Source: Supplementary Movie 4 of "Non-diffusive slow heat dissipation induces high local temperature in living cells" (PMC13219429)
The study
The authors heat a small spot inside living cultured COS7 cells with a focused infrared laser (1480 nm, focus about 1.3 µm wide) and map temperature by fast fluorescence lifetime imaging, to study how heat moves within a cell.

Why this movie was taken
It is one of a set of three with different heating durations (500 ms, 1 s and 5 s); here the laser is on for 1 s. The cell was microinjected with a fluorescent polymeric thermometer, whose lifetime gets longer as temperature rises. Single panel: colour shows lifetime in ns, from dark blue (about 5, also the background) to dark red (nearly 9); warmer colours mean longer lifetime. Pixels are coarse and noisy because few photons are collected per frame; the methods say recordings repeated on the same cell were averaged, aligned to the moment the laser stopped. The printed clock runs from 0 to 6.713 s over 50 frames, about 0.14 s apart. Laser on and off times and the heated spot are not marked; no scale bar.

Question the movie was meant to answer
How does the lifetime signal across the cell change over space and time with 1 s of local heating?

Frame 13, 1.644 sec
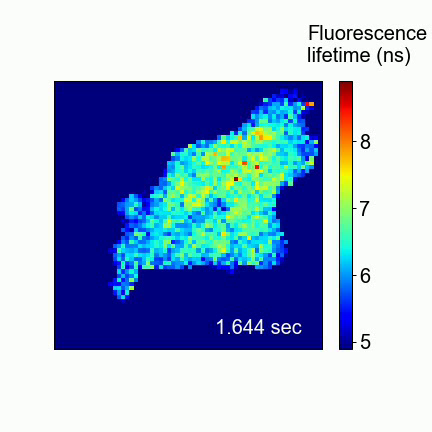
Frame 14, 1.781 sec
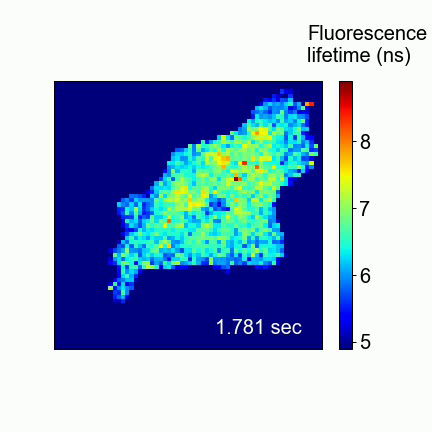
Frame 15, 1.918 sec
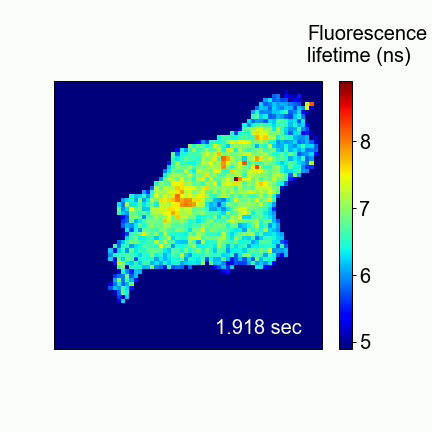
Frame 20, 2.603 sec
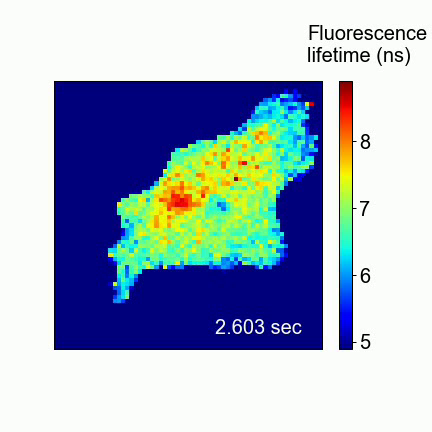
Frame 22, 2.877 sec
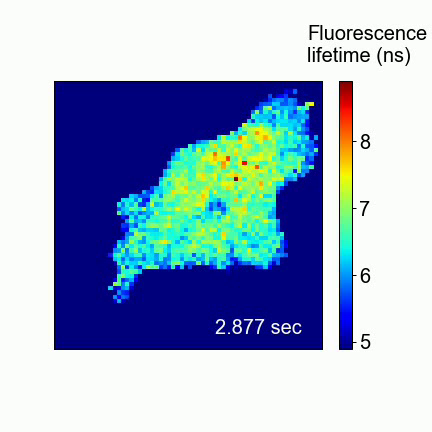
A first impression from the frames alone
The hot spot keeps climbing for hundreds of milliseconds instead of reaching a plateau at once. Seen: core lifetime rises about 1.2 ns by 1.918 s, is about 7.9 ns at 2.055 s and about 8.4 ns by 2.603 s, while the halo fills in. Known: a micrometre-scale source in water should approach its local steady state within milliseconds, although slow warming of a large surrounding volume can add a small creeping background. Inference: the core's slow gain, about 0.7 ns, is much larger than the cell-wide excess of about 0.2 ns left afterwards, so a uniform warming background added linearly does not account for it. Something local or nonlinear seems to add to the slow rise at the core.

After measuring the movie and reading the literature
Laser-heated spot keeps creeping warmer, already plotted
In all three cells where it could be tested, a laser-heated spot warmed mostly within about a quarter of a second and then kept creeping up, but distant parts of the same cell crept up too, and the paper already plots this slow rise.

When a small spot in a cell is heated, how fast does it reach its final temperature? The first reader saw the hot spot climb through the pulse and suspected something local beyond general warming.

What cannot be tested comes first. There is no record of laser power, focus or single heating cycles, so these movies cannot establish the cause.

The climb is there. The core stands 0.96 ns above baseline at 1.918 s, 1.24 at 2.055 s and about 1.5 late in the pulse, with noise of 0.06 ns per frame. The later gain is 0.28 ns, not 0.7. The first two frames are unsafe, because many cycles are averaged on laser stop and the shutter and scan are not synchronised.

The reader compared the core with warmth left after the pulse. The proper comparison is with distant cytoplasm during it. That also creeps up, by 0.13 ns, about half the core's gain. In degrees the local excess is 0.39 C counted from 2.055 s but 0.18 C from one frame later, against temporal noise of 0.14 C. It is marginal here.

The shared creep is seen in 3 of 3 testable cells. A clear local excess is seen in only 1 of 3, the 5 s cell, at 0.57 C. The other 1 s cell is weak, and some of its core pixels are clipped. After laser-off in the 5 s cell the core-far difference is 0.38 C in the first frame and under 0.1 C in the next. This does not separate stored heat, which the paper says can persist about 200 ms, from focus or power drift. One liposome is within about 6% of its plateau at 0.2-0.4 s.

A conduction sum for light absorbed along the beam predicts some slow creep, with a larger share far from the focus. It goes the right way, but it is at least two to three times too small, its halo is too broad, and it predicts more liposome creep than I measured. I therefore only lean towards slow warming of the surroundings, at 45%; slow heat handling by the cell itself, the authors' view, remains open at 25%. Calibration curvature does not explain the gain.

The paper already states that temperature 'rapidly increased followed by a gradual increase' and plots it for whole cells and for a 10 um square on the spot. Figure 5 and several supplementary figures were not opened. What is left is a weak local excess in one cell, which records of laser power and focus would test.

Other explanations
1. Slow heat handling by cell material (the authors' non-diffusive dissipation), about 25%. FOR: the cytoplasm creeps while the liposome is nearly flat in Fig. 3f and in Movie 1; conduction alone is too small. AGAINST: liposome and whole-cell movies use different probes and geometry; nothing here tests mechanism.
2. A local slow heating process at the focus, about 7%. FOR: in Movie 5 the core gains 0.46 ns against 0.21 ns far away, with a fitted time constant of 2.2 +- 0.4 s against 0.7-0.8 s far away. AGAINST: 1 of 3 cells. After laser-off the whole core-far difference falls to 0.38 C in the first frame and 0.04-0.09 C in the next three. The slow part cannot be separated in those frames, and the paper reports gradients lasting about 200 ms in cytoplasm, so stored local heat lasting one or two frames is not excluded.
3. Focus or laser-power drift during the pulse, about 15%, mainly for Movie 5's excess. FOR: it would stop with the laser; z height and laser power were adjusted between recordings. AGAINST: no direct evidence; the nearly flat liposome argues against large power drift in that one recording.
4. Probe nonlinearity, about 5%. The calibration slope is 0.34 ns per C at 6 ns, 0.46 at 7.5 and 0.38 at 8.5; the excess remains after conversion. Pixels of higher baseline lifetime show no consistent larger gain.
5. Start jitter from averaging: explains some of frames 14-15, not the gain after frame 16.

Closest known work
PMC13219429 (source paper, opened) is the nearest: same cells, probe and laser, and it states and plots the fast then gradual rise, including in a 10 um square on the heated spot. Left as new: only the comparison of core with far cytoplasm during the rise, a clear local excess in 1 of 3 cells.
PMC3789807 (opened, passages): focused infrared heating in worms and bacteria; continuous light 'rapidly reaches an approximately steady-state' distribution. Agrees with the fast part; no slow rise in the passages read.
PMC3896399 (opened, passages): infrared heating of worm neurons; says continuous light reaches a steady state and heat spreads to the surroundings; no time course of the focus in the passage read.
PMC11609584 and PMC13716000: openings seen in search only, not opened.

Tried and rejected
Saturation: none in the main core, but 4% and 1.3% of late core values in Movies 2 and 5. Calibration curvature: does not remove the excess. Baseline-lifetime dependence: no consistent trend; one outer bin in the main movie was higher (0.18 against 0.13 ns), the matching inner bin lower. Conduction sum: right sign, too small in creep, too broad in halo. Liposome: result depends on a linear correction for drifting intensity. Bootstrap errors are over pixels and understate frame-to-frame error, so the temporal s.d. is given beside them.

